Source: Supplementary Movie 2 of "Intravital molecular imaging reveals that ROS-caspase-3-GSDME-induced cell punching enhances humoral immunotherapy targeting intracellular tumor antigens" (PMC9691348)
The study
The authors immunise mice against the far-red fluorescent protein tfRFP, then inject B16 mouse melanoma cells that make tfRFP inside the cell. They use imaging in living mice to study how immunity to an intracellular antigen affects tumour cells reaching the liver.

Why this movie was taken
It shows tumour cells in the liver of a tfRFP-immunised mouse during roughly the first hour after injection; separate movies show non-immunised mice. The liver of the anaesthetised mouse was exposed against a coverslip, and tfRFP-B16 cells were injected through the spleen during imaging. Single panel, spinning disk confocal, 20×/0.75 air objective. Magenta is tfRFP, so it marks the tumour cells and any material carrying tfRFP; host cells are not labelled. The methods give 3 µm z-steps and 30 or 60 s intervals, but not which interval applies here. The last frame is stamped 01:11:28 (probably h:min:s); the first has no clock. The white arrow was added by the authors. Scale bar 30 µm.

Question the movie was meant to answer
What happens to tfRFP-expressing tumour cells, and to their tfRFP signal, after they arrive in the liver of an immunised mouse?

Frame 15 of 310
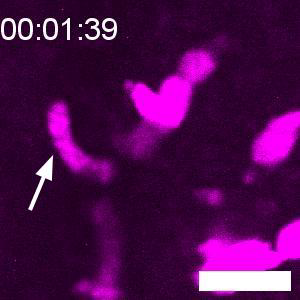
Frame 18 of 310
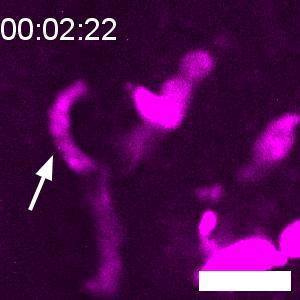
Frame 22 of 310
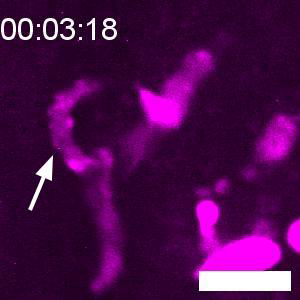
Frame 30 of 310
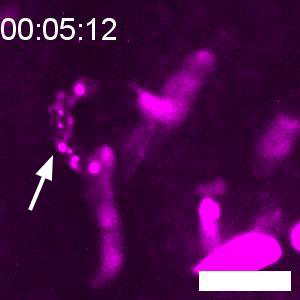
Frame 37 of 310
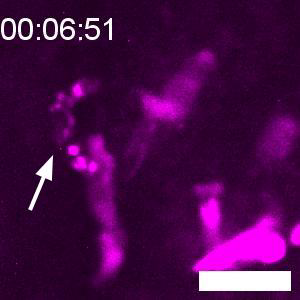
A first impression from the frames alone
Even tfRFP turns granular along a whole stretched cell within about 14 s, then coarsens into fewer, larger beads with most signal kept. The whole limb becomes granular almost at once, and many fine grains give way to fewer beads of 2–4 µm. The notes estimate at least three-quarters of the signal stays. Simple lysis should wash soluble tfRFP out, and classical apoptotic body formation is usually slower. One idea is that a membrane opening admits anti-tfRFP antibody, which cross-links the cytosolic protein into a coarsening condensate before it escapes. The antibody would then turn a fast leak into retained particulate antigen. Pearling, blebbing or calcium-triggered cortical collapse could also produce beads.

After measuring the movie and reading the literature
Antibody may clump tumour protein before it leaks
In vaccinated mice, one tumour cell's evenly spread red protein broke into bright beads within about half a minute, and one two-coloured cell in another movie suggests such beads are clumps of that protein, not pieces of cell, although whether antibody entered the cell to make them was not tested.

What is untested comes first: neither antibody nor membrane was imaged live, and there is no two-colour cell in a non-immunised mouse. Antibody entry and the order of events are therefore inference.

Tumour cells arriving in an immunised liver meet blood full of antibody against tfRFP, a protein held inside the cell. In 1 of 3 measured cells the limb is smooth through frame 22, grained at 23 and strongly beaded by 24: texture goes from 0.18 to 0.25 and 0.31 while two neighbours do not change. The event is real and local, taking 14-28 s. About 80% of limb signal remains at frame 37, a lower bound because beads clip, but only 25% by frame 91. Grains give way to fewer beads by eye, yet measured diameter does not grow, so coarsening is weakly supported.

Are the beads pieces of cell or clumps of protein? One colour cannot say. In the one two-colour cell examined (S7, immunised), tfRFP gathers into beads while GSDME-GFP remains a smooth body that fades. Along the upper body tfRFP varies by 11-31% and GFP by 4-7%; a tfRFP gap can be GFP-bright, and the tip bead is GFP-poor. At a neck both colours dip. Cytoplasmic fragments should carry both. Against this, the process took about 6 min, whole-body measures are mixed because the bottom lobe carries both colours, the upper region was chosen afterwards, and GSDME-GFP is not inert.

None of 3 non-immunised movies shows abrupt whole-limb graining: S3 sheds large beads over minutes, S4 loses tfRFP without grains, S5 cells stay whole by eye. Their 60 s frames could miss a brief stage.

The source paper already shows this cell in Fig 3E, identifies such particles as IgG-positive and membrane-negative, and describes S7 as microparticles plus GFP loss. The antibody half of the interpretation is the authors' own. What remains is place, order and speed. The authors have antigen escaping and being captured outside, with a clump beside a hole in Fig 5G. The pixels lean towards clumping across the still-formed cell with little loss in the first 28 s, but projection cannot separate inside from surface.

I put in-cell immune clumping at about 50%, capture outside at 20% and membrane-bound beading at 18%. No matching live observation was found. This is a refinement of a reported result, resting on two cells.

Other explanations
1) Pearling, blebbing or fragmentation into membrane-bound pieces (about 18% for the S2 event). For: S2 has one colour; in non-immunised S3 a stretched tip sheds roughly 4 µm beads over 4-10 min, and apparent bead size in S2 (about 3.3 µm) is nearer to the paper's membrane-coated particles (4.18 µm) than to its complexes (0.75 µm), although blur inflates it. Against: S7 beads lie in a smooth GFP body; S2 grains at once along and across the limb.
2) Antigen leaks, is precipitated outside, and sticks to the cell or sinusoid wall (about 20%; the authors' order). For: Fig 5G shows an IgG-positive clump beside a membrane hole. Against: immediate limb-wide pattern, little loss in the first 28 s, S7 beads within the body outline; projection cannot prove inside.
3) tfRFP clumping or partition without antibody, after calcium, pH or crowding change (about 10%). For: no antibody-free two-colour cell was imaged. Against: Raptinal-treated cells leak tfRFP rather than bead.
4) Artefact of focus, gain, clipping or compression (about 2%). Against: neighbours unchanged. Faint green rings round S7 beads are probably a compression/clipping artefact and were not read as membrane.

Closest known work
Nearest, and the only paper opened: PMC9691348 (the source). Same: this cell, immune-complex identity, membrane-negative particles, GSDME-GFP loss. Left as new: onset within 14-28 s in one cell, early retention, tfRFP beads against smooth GFP in one cell, and the untested idea that antibody enters before antigen escapes. Its ref 28 (subcutaneous tfRFP complexes) did not come up and was not read.
Abstracts seen only, not opened: PMC5563323 (review of antibodies against intracellular tumour antigens; general principle); PMC5612957 (pores as entry route, heparin trapping malaria merozoites in perforated erythrocytes; loose analogy, no antibody); PMC4358226 (fluorescent melanoma antigen deposited in lymph nodes; later fate). Searches on antibody condensates, gasdermin pores with antibody entry and antibody cross-linking gave no matching live observation, within open-access titles and abstracts only.

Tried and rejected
Rejected focus or gain change: neighbours keep flat texture through frame 23. Rejected strong coarsening: diameter constant, detector counts similar on the smooth limb. S7 2D texture and correlation came out against a tfRFP-only pattern (GFP texture also rose, 0.10 to about 0.2); set aside because chroma rings and the shrinking GFP signal plausibly drive it, which is my judgement. The full-axis profile also showed GFP ripple rising to 0.13-0.16, with correlation about 0.4-0.6, because the bottom lobe narrows in both colours. The upper-body profile was chosen after seeing this, so it is a post hoc region; even there correlation runs -0.72 to 0.62, and only ripple amplitude and peak/trough values are relied on. GFP loss alone is not used as proof of leakage: one green neighbour also dimmed (103 to 55) while another held at 66-69.

